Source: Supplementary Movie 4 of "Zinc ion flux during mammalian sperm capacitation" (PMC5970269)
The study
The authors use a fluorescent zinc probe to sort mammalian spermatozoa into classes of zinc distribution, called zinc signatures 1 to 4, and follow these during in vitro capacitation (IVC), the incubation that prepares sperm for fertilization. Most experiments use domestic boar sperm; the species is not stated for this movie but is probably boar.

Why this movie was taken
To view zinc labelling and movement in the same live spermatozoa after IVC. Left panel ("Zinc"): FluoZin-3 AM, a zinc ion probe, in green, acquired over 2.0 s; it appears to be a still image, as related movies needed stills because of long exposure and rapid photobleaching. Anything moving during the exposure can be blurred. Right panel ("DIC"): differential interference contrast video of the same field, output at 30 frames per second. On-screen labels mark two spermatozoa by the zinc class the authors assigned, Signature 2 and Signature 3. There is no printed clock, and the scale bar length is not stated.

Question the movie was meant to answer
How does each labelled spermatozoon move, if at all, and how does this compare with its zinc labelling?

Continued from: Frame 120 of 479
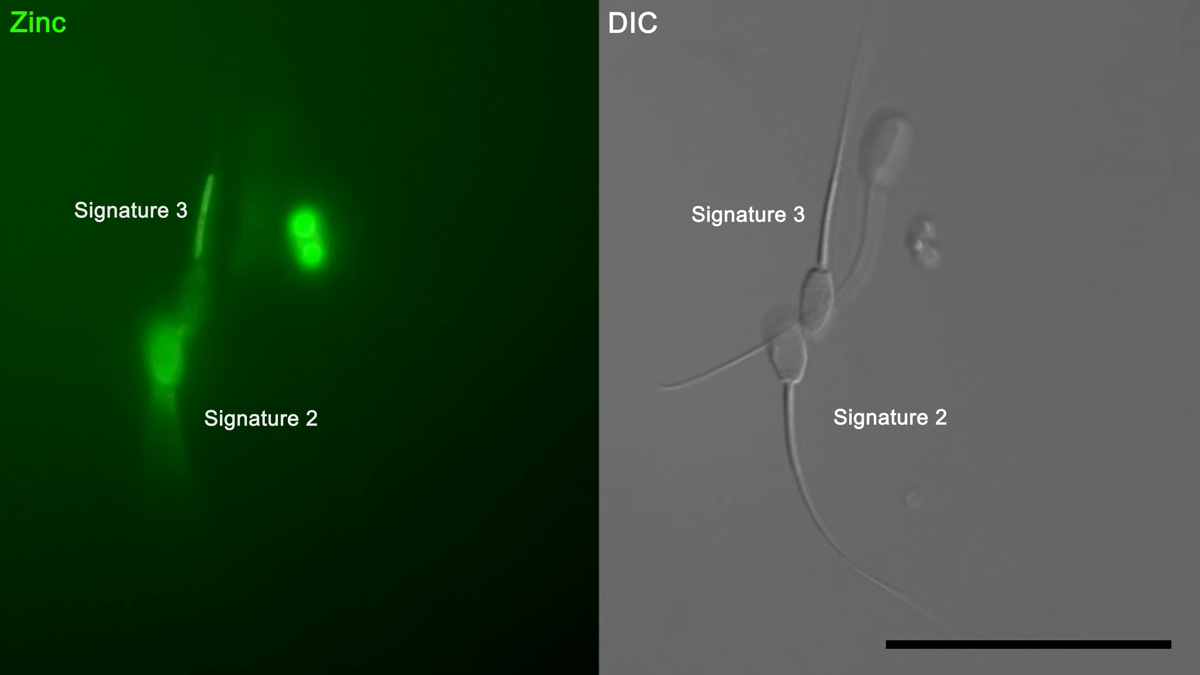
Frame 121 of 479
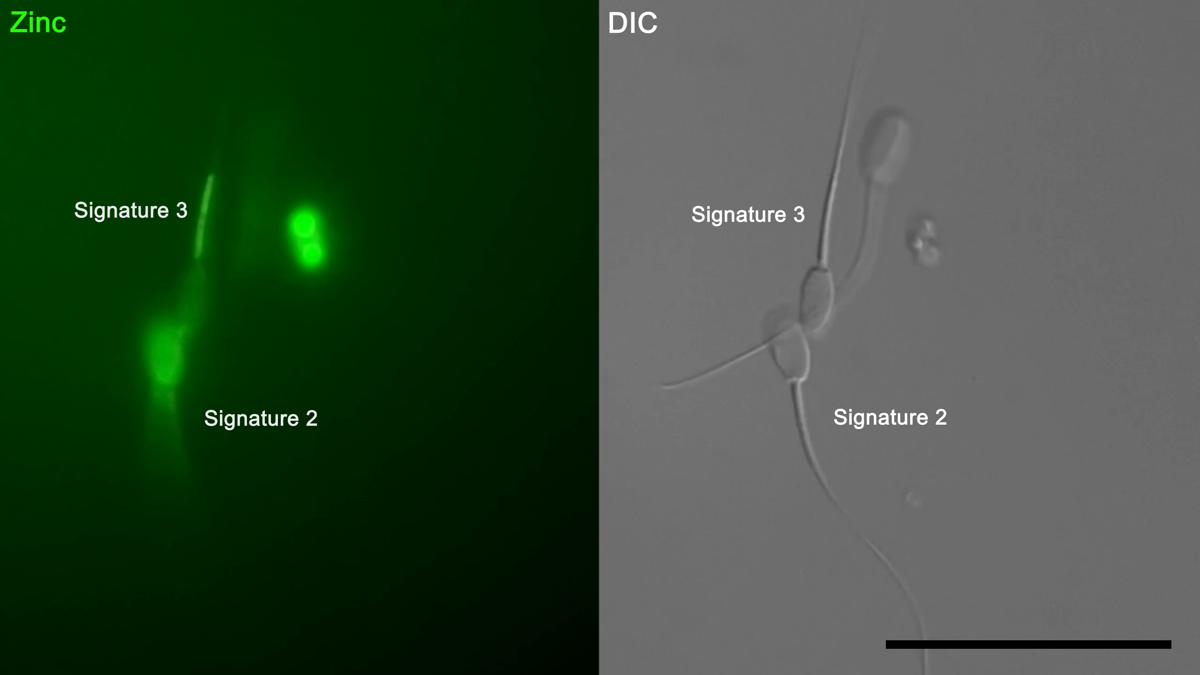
The signature 2 sperm is back in the shallow S with which the clip opens: its proximal flagellum curves toward the favoured side, its distal tail bends the other way, and its midpiece and head base are tilted. Sliding is biased in opposite directions along the axoneme in this one shape, as in a travelling wave.

The change from the deep bend is the clip restarting, not dynein reshaping the tail. The field brightens abruptly exactly as it did 60 frames earlier, and the posture is the one seen at frames 1 and 61. The match is therefore not evidence of a stereotyped cycle, and the distal tail's return to view is not a measure of how briefly it had faded.

The movie still offers about 2 s of independent record at playback speed. Within it the signature 2 sperm beats and the signature 3 flagellum is inactive; whether the beat lasts longer is not shown.

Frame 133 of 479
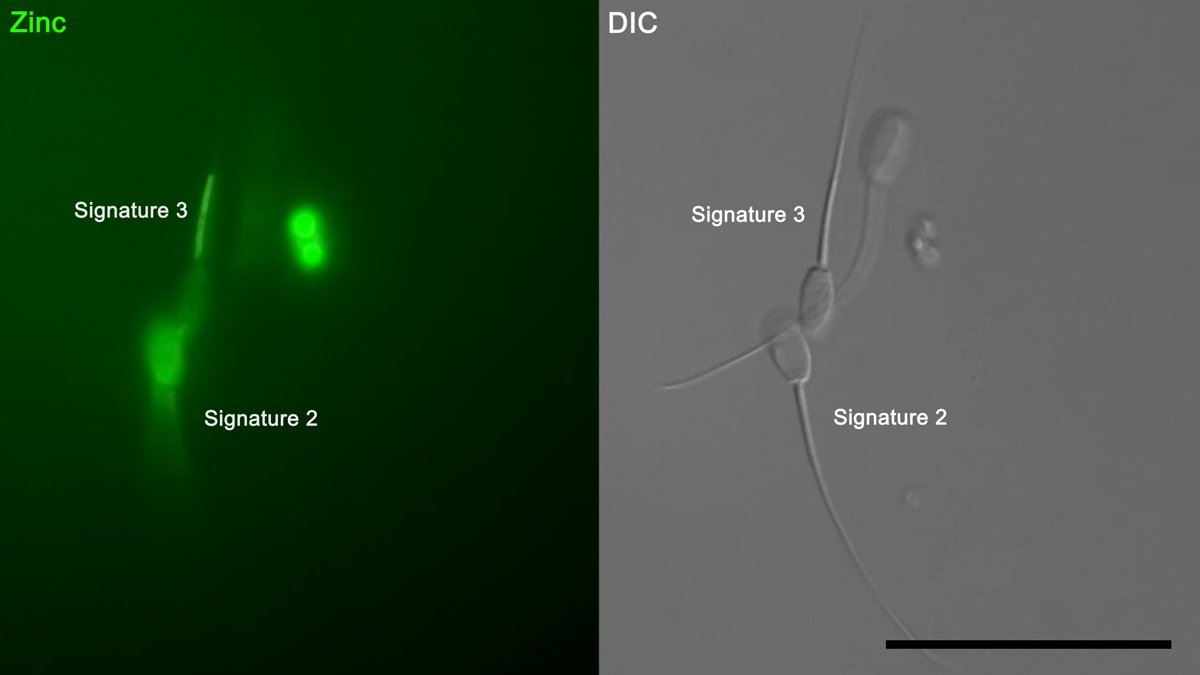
The signature 2 sperm's first 0.4 s of beating is shown for the third time. Its flagellum goes from the S into a one-sided bend at frame 122, straightens at a tilt, bends more deeply around 127, and then alternates between arcs and more open forms, ending in a smooth arc. In the deeper bends the midpiece and head base swing back from the favoured side, again as a pivoting attachment would allow.

The proximal flagellum bends toward the same side in every shape, while the distal tail is sometimes straight and sometimes curved either way. The one-sided curvature is thus steadiest near the base, and the oscillation is freest toward the tip. A held head could produce that difference by limiting movement at the base, as could a lasting bias in dynein activity.

No steady increase in amplitude appears, and the signature 3 flagellum is inactive. Because the clip is replayed, neither sperm's behaviour is documented beyond about 2 s.

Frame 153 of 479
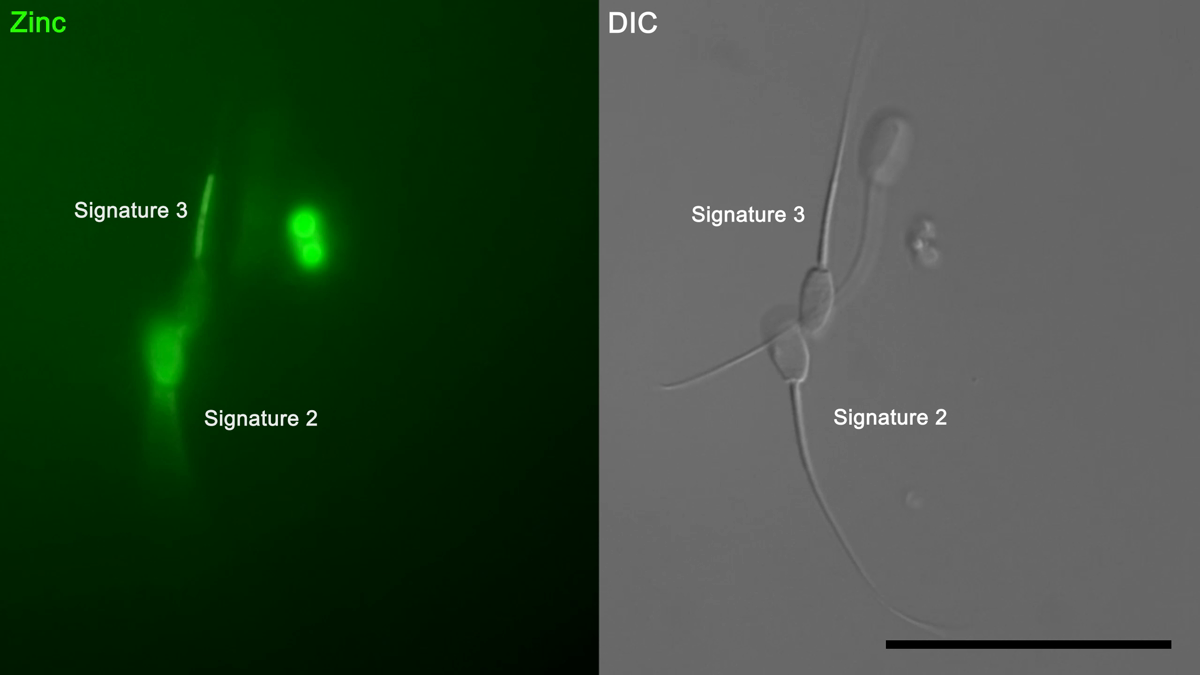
The signature 2 sperm's flagellum alternates between S shapes and one-sided bends as dynein-driven sliding switches along the axoneme. In these frames, seen twice before in the replayed clip, it moves from an S at frame 136 to a deep bend at 140, to another S at 147, to a deep arc at 148, and through a further S at 152.

It now carries two curves to the favoured side at once, one near the midpiece and one far down the tail, joined by a straighter stretch rather than a clear reverse bend. In a travelling wave this would be a new bend forming near the base before the previous one has left the tip. Because both appear in a single frame, this reading does not depend on the order of frames. The weak bend between them favours a genuinely asymmetric beat, at least in this phase, perhaps through calcium's effect on dynein. The S one frame earlier shows, though, that the distal tail can still bend the other way.

The head base rocks slightly, as a tethered pivot would allow. The signature 3 sperm remains inactive.

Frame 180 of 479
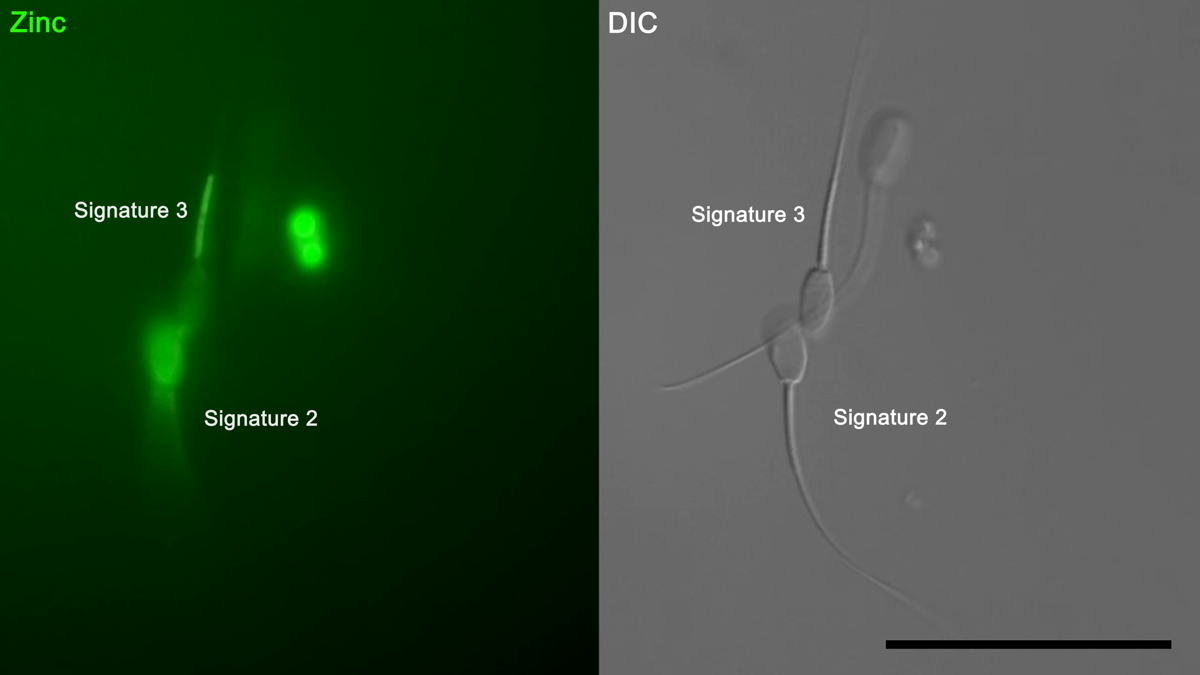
The signature 2 sperm's flagellum goes through the most vigorous part of the clip again. From the paired curves it takes a slight S at frame 154, and one frame later the deepest bend seen, with the distal tail about 60° from the midpiece. Deep bends then recur at 158, 164, 172, 178 and 180, with straighter or S-shaped forms between them. As the tail bends deeply, the midpiece swings back in line with the head and the head base rocks away from the favoured side, as a tethered pivot would allow. In the final bend the distal tail is straight and faint, probably because it is sweeping fast or leaving focus.

The deep-bend posture matches frames 60 and 120 because the same 60 frames have now played three times. The beat cannot be called stable or sustained on that basis. Within the clip's 2 s the contrast holds: the zinc-rich signature 2 sperm beats, and the signature 3 sperm does not.

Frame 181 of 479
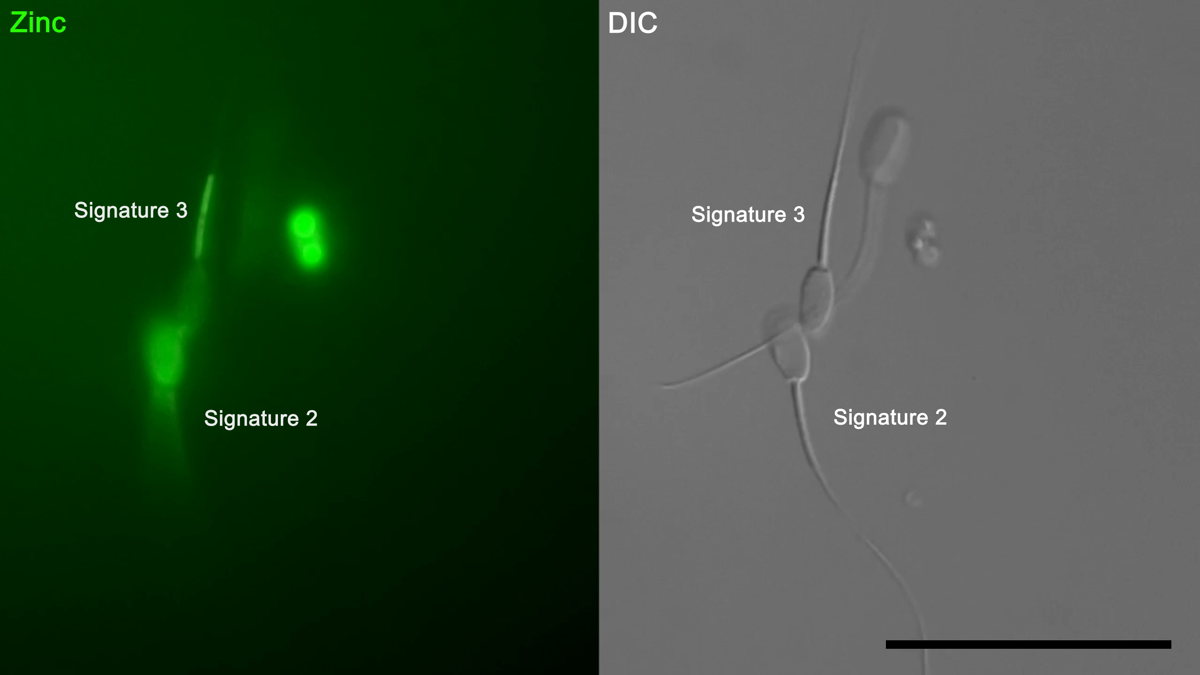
The signature 2 sperm appears in a shallow S in place of the deep bend: its proximal flagellum curves gently to the favoured side, its distal tail bends the other way, and its head base sits tilted toward that side. Within this one shape, dynein-driven sliding is biased oppositely along the axoneme, as a travelling wave requires.

The step itself is the seam where the 60-frame clip restarts, with the same jump in field brightness as at frames 61 and 121, so it carries no information about beat speed. Fast beating rests on changes inside the clip, such as the nearly straight tail bending deeply in one frame at 119 to 120.

The signature 3 sperm remains inactive, but a replay adds no independent time to that observation.

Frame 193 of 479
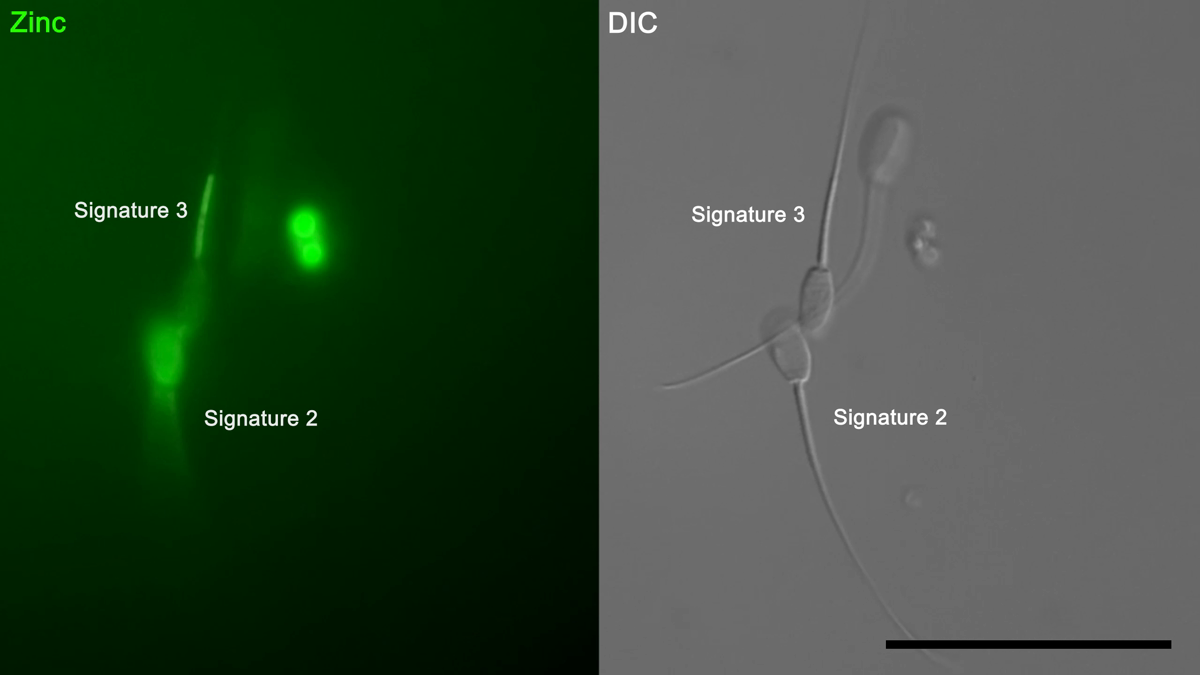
The signature 2 sperm's flagellum repeats the opening of the clip, with dynein bending it first one way in the distal tail and then back. The S gives way in one frame to a bend toward the favoured side at frame 182, the tail straightens from 183 to 185, a deeper bend forms by 187, and arcs and more open forms alternate until the present smooth arc. This adds no new beating time.

Some of these changes take a single frame, about 33 ms at playback speed, so dynein-driven sliding must switch at least that quickly; a faster beat could have completed extra cycles between views. The bends here are moderate compared with the deepest ones later in the clip. In other work the first form of hyperactivation in pig sperm is bending mainly toward one side, with exaggerated bends coming later [PMC9019019]. The lack of an extreme, whip-like beat therefore does not rule hyperactivation out, and one-sidedness alone does not prove it.

The tethered head makes no progress, and the signature 3 sperm's straight flagellum stays inactive.

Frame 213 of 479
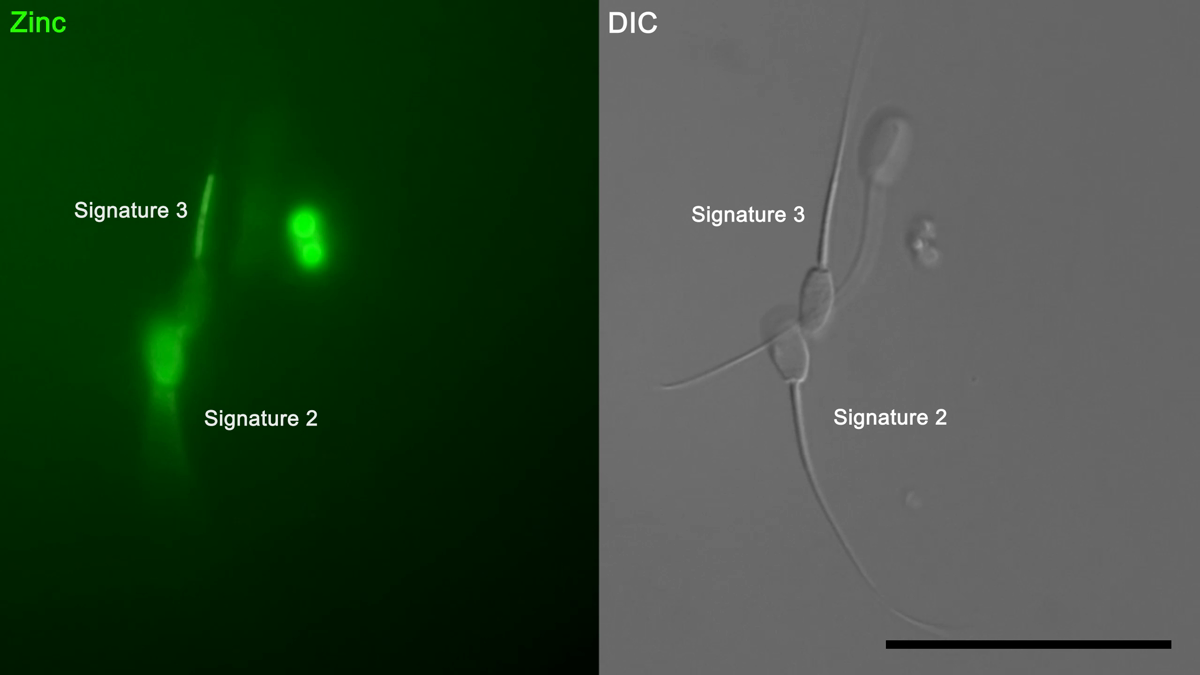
The signature 2 sperm's flagellum behaves as if a travelling wave rides on a standing bias toward one side. Its proximal tail never curves the other way in these frames, yet the distal tail repeatedly does so, in S shapes at frames 196, 207 and 212, with deep one-sided bends at 200, 202 and 208 between them. It ends with one curve near the midpiece, a straighter stretch, and another curve to the same side near the tip. If these are successive bends, the tail holds about one wavelength, with the opposing bend between them nearly cancelled by the bias. That bias seems stronger near the base; calcium acting on dynein could cause it, but so could intrinsic axonemal asymmetry or the tethered head.

The order and final posture match those ending at frame 153 because the same clip is playing, so this is not independent evidence of sustained beating. The signature 3 sperm remains inactive, and the bends still do not settle whether the beat is hyperactivated.

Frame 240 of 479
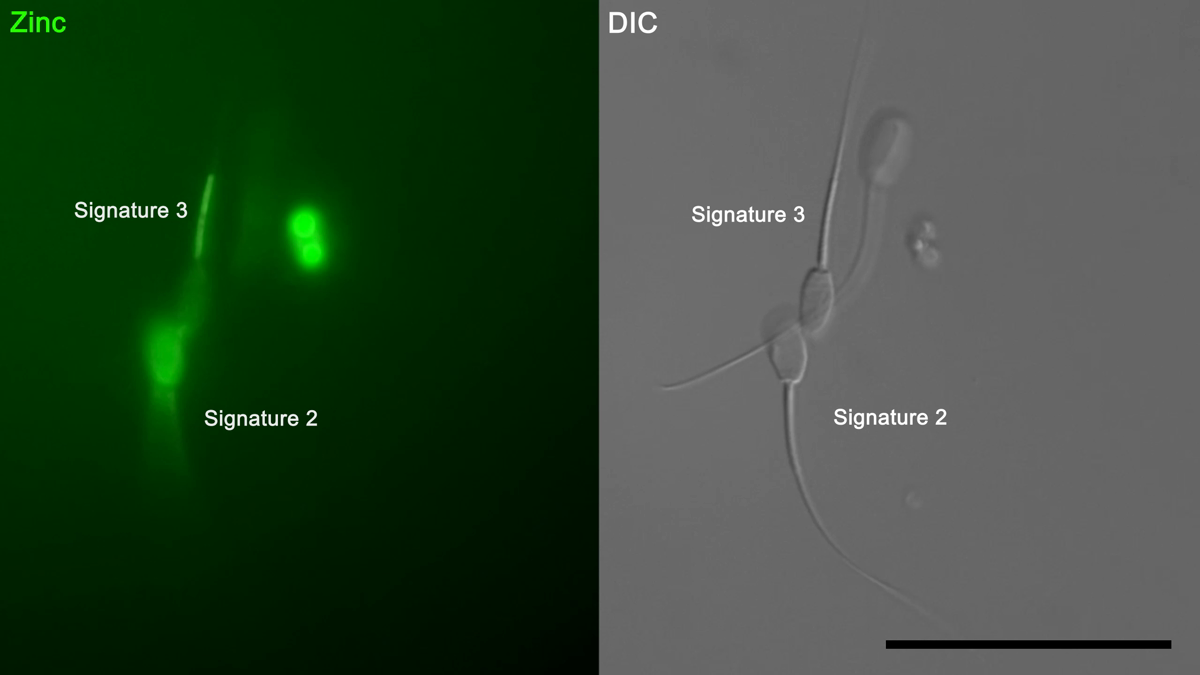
The signature 2 sperm's flagellum rocks between open and strongly bent forms as dynein-driven sliding switches along the axoneme. Its paired curves give way to an S, then to the deepest bend of the clip at frame 215, and deep and open shapes alternate from there. Bends at 236 to 238 are followed by a nearly straight tail at 239 and a new deep bend at 240, so the last two bends belong to separate strokes and their positions cannot be compared to follow one bend toward the tip.

Through the deep bends the midpiece and head base lie back from the favoured side, but the midpiece does not swing clearly to the other side. Over the whole clip it sweeps about 13° in tilt, and the FluoZin-3 fan at the end of the midpiece is about twice as wide as that sweep with blur allowed for. The sampled beat therefore does not explain the full fan; the sperm may have beaten or rocked more widely during the zinc exposure, or defocus may have widened the signal.

The signature 3 flagellum stays inactive, with no new independent time.

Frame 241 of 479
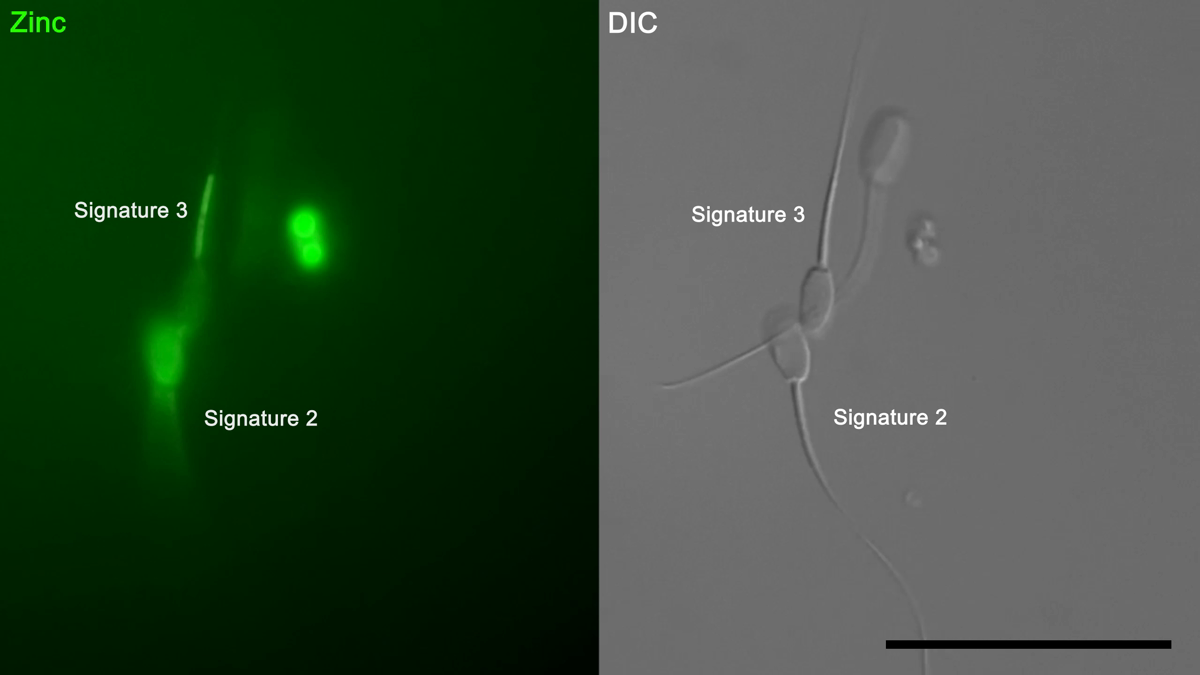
The signature 2 sperm's flagellum is back in the shallow S: its proximal part curves toward the favoured side, its distal tail turns the other way and can be traced again, and its midpiece and head base are tilted toward the favoured side. In this posture dynein-driven sliding is biased oppositely in the two regions, so the axoneme can still produce a reverse bend distally and is not locked into one-sided bending.

The change from the deep bend is probably not a 33 ms beat movement. It falls where a 60-frame loop would restart, as at frames 61, 121 and 181, so a fourth match makes the loop reading stronger still and adds no new information about beat speed or endurance. The signature 3 sperm remains straight and inactive. The evidence is still about 2 s of one tethered, zinc-rich sperm beating beside one immobile sperm with little head zinc, which cannot link either zinc state to motility in general.

